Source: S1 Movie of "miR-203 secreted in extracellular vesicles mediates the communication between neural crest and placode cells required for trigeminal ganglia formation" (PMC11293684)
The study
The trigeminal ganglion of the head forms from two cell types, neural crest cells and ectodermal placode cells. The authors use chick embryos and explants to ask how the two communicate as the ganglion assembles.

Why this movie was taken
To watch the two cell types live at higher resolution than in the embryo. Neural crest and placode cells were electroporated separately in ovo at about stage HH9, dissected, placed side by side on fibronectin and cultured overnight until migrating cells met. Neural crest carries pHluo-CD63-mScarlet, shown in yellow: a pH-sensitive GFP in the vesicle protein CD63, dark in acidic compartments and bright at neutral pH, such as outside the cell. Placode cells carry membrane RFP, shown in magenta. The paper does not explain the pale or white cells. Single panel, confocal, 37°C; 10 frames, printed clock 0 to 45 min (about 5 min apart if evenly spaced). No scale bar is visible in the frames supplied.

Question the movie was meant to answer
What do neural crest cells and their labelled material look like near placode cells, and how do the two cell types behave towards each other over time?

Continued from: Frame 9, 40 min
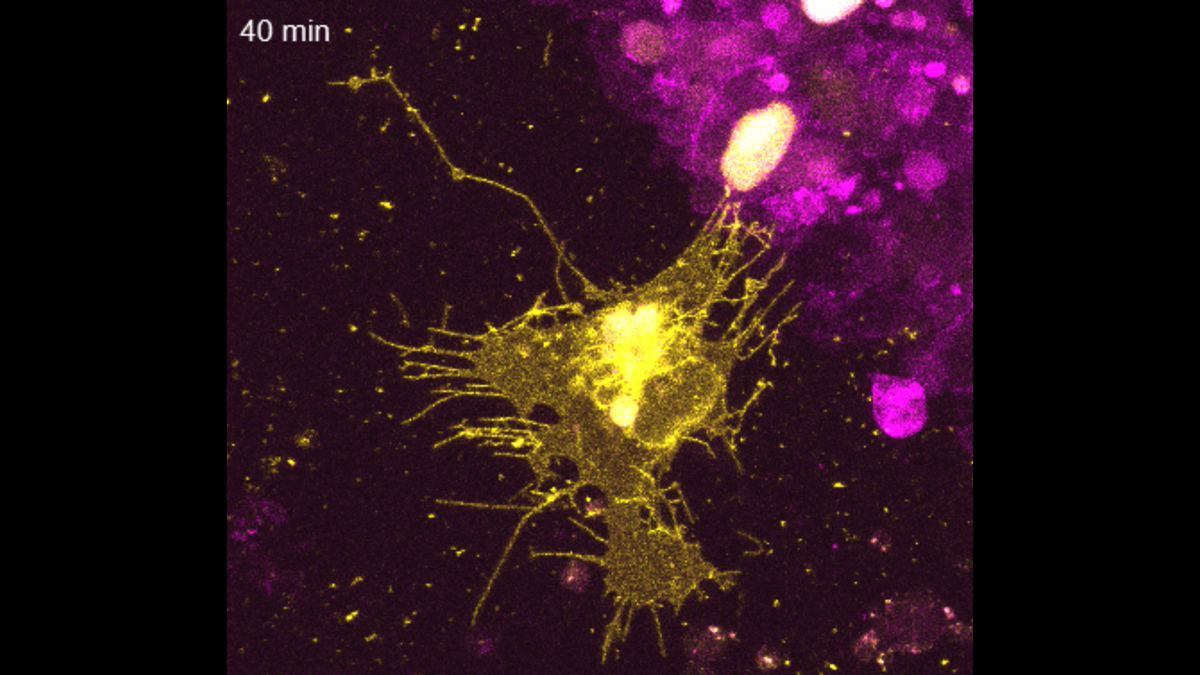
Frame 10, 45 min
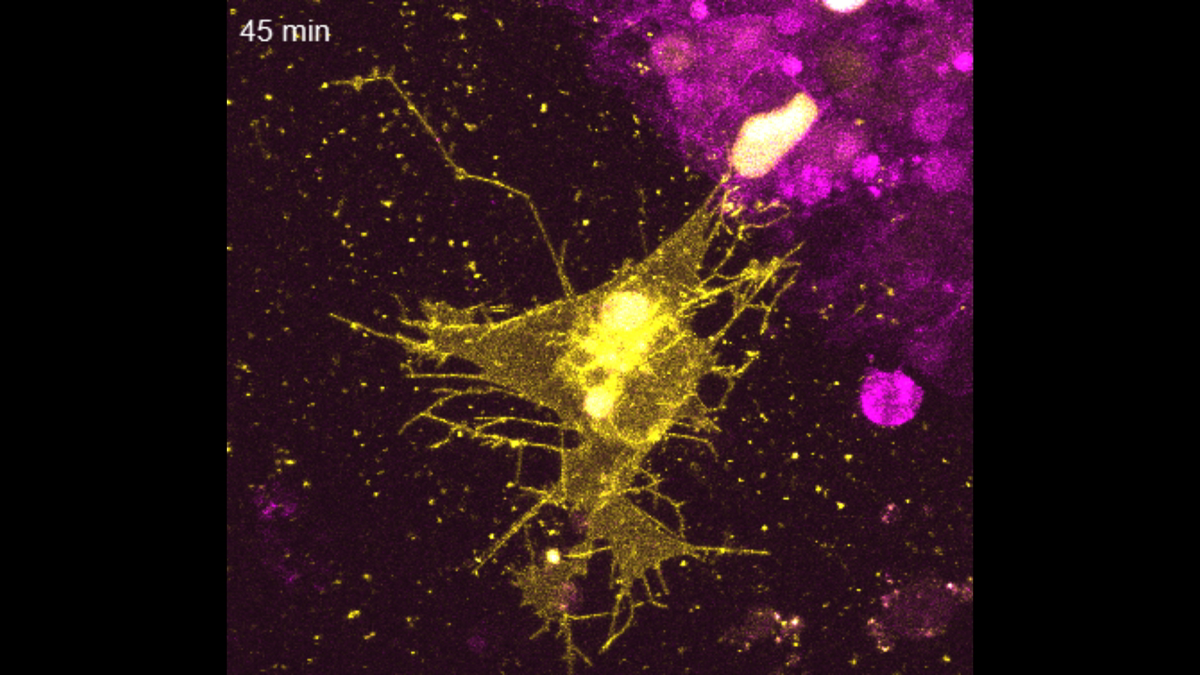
The neural crest cell keeps the flank as its farthest front but divides it. The broad flank sheet narrows to a pointed lobe while a second, spiked lobe spreads beside it, and together they hold most of the ground just gained. The outward arm re-extends to a tapered tip with one long leading process. Footprint is almost unchanged, so protrusions are probably competing for a limited supply of membrane and actin.

At the placode edge, parallel filopodia become a branched, looped mesh whose tips still reach the placode cells. Contact persists through these processes, although the sheet and nucleus remain well back from where they once lay; the cell has partly withdrawn without letting go. The bridge to the pale cell consolidates into a tapered sheet. That cell becomes waisted and shifts slightly away, along with placode material near it, so it may be moving with its neighbours rather than being pulled.

The new lobe overlaps a placode-labelled patch, with a bright body carrying both labels beside it, but neither uptake nor release is shown. The placode cell at the margin, now well separated from the dense group, rounds up, perhaps loosening its adhesion. Puncta are plentiful again, probably because focus is closer to the substrate.

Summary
The neural crest cell spreads, then moves its body away from the placode edge while filopodia and a bridge keep it in contact. At 0 min it is rounded against the placode edge, linked to the pale cell by a faint strand, with long CD63-positive fibres pinned to the fibronectin, probably left by earlier crawling. Its footprint nearly triples by 30 min and then stays almost constant. From 5–15 min it elongates away from the placode cells, partly along an earlier fibre's path; the outward front then gains little lasting ground. From 20–35 min the nucleus travels more than its own length from the pale cell, swinging around a bright cluster that moves much less. Sheet at the placode edge roughly halves between 30 and 35 min and shrinks again by 40 min, while a flank sheet spreads (40 min) and splits (45 min), probably as local actin assembly and contraction compete. The fibre network is pruned to one kinked fibre, and at least some puncta probably come from broken fibres.

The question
Partly answered. Near placode cells, this neural crest cell carries CD63 over its surface, filopodia and long fibres, in a bright internal cluster, and on puncta scattered across the fibronectin (0, 10 and 25 min). Another movie of the study shows similar fibres breaking into rows of dots behind moving neural crest cells, which supports fibre breakage as one source. Changes in puncta number mostly cannot be read as release: in the authors' z-stack puncta are concentrated near the substrate, so focus alone could cause them. Filopodia keep reaching the placode edge (10, 25, 35 and 45 min), but the body and sheet withdraw, so there is partial retreat with lasting contact, and no invasion. Contact inhibition is known between Xenopus neural crest and placode cells [PMC4552721] and could contribute, but it is not tested here. The placode group stays largely cohesive, although one marginal cell blebs, draws in and rounds up. Release, uptake and signalling are not shown: overlapping labels do not prove transfer. One main cell, changing focus and no cell cultured alone prevent attributing its behaviour to placode cells.

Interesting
1. The upper fibre's bends at 15 and 40 min lie at the same point, a branch of the network already present at 0 min, and a second kink also persists with a small swelling from 25 min. Long-lived anchors probably catch the fibre while the cell moves its base; the swelling could be a migrasome. Confidence is moderate for anchoring, low for a migrasome. Integrin and TSPAN4 imaging, with correlative electron microscopy, would test both.

2. The nucleus and placode-facing sheet retreat while the bridge to the pale cell narrows and is then rebuilt (20–45 min). The bridge could be an adhesion under load that delays separation, though the pale cell may move by itself. Confidence is moderate. Cutting the bridge by laser and measuring recoil, then perturbing N-cadherin, would test this.

3. The bright internal cluster persists throughout and its pale spots are bright for pHluorin as well as red, so they are not simply quenched, acidic endosomes. They could be weakly acidic, CD63-rich compartments or ingested placode membrane beside them. Confidence is low, since red labels overlap and the signal is near saturation. Separate fluorophores, Lamp1 labelling and ammonium chloride to neutralise acidic compartments would help: little brightening would mean that they were already near neutral.

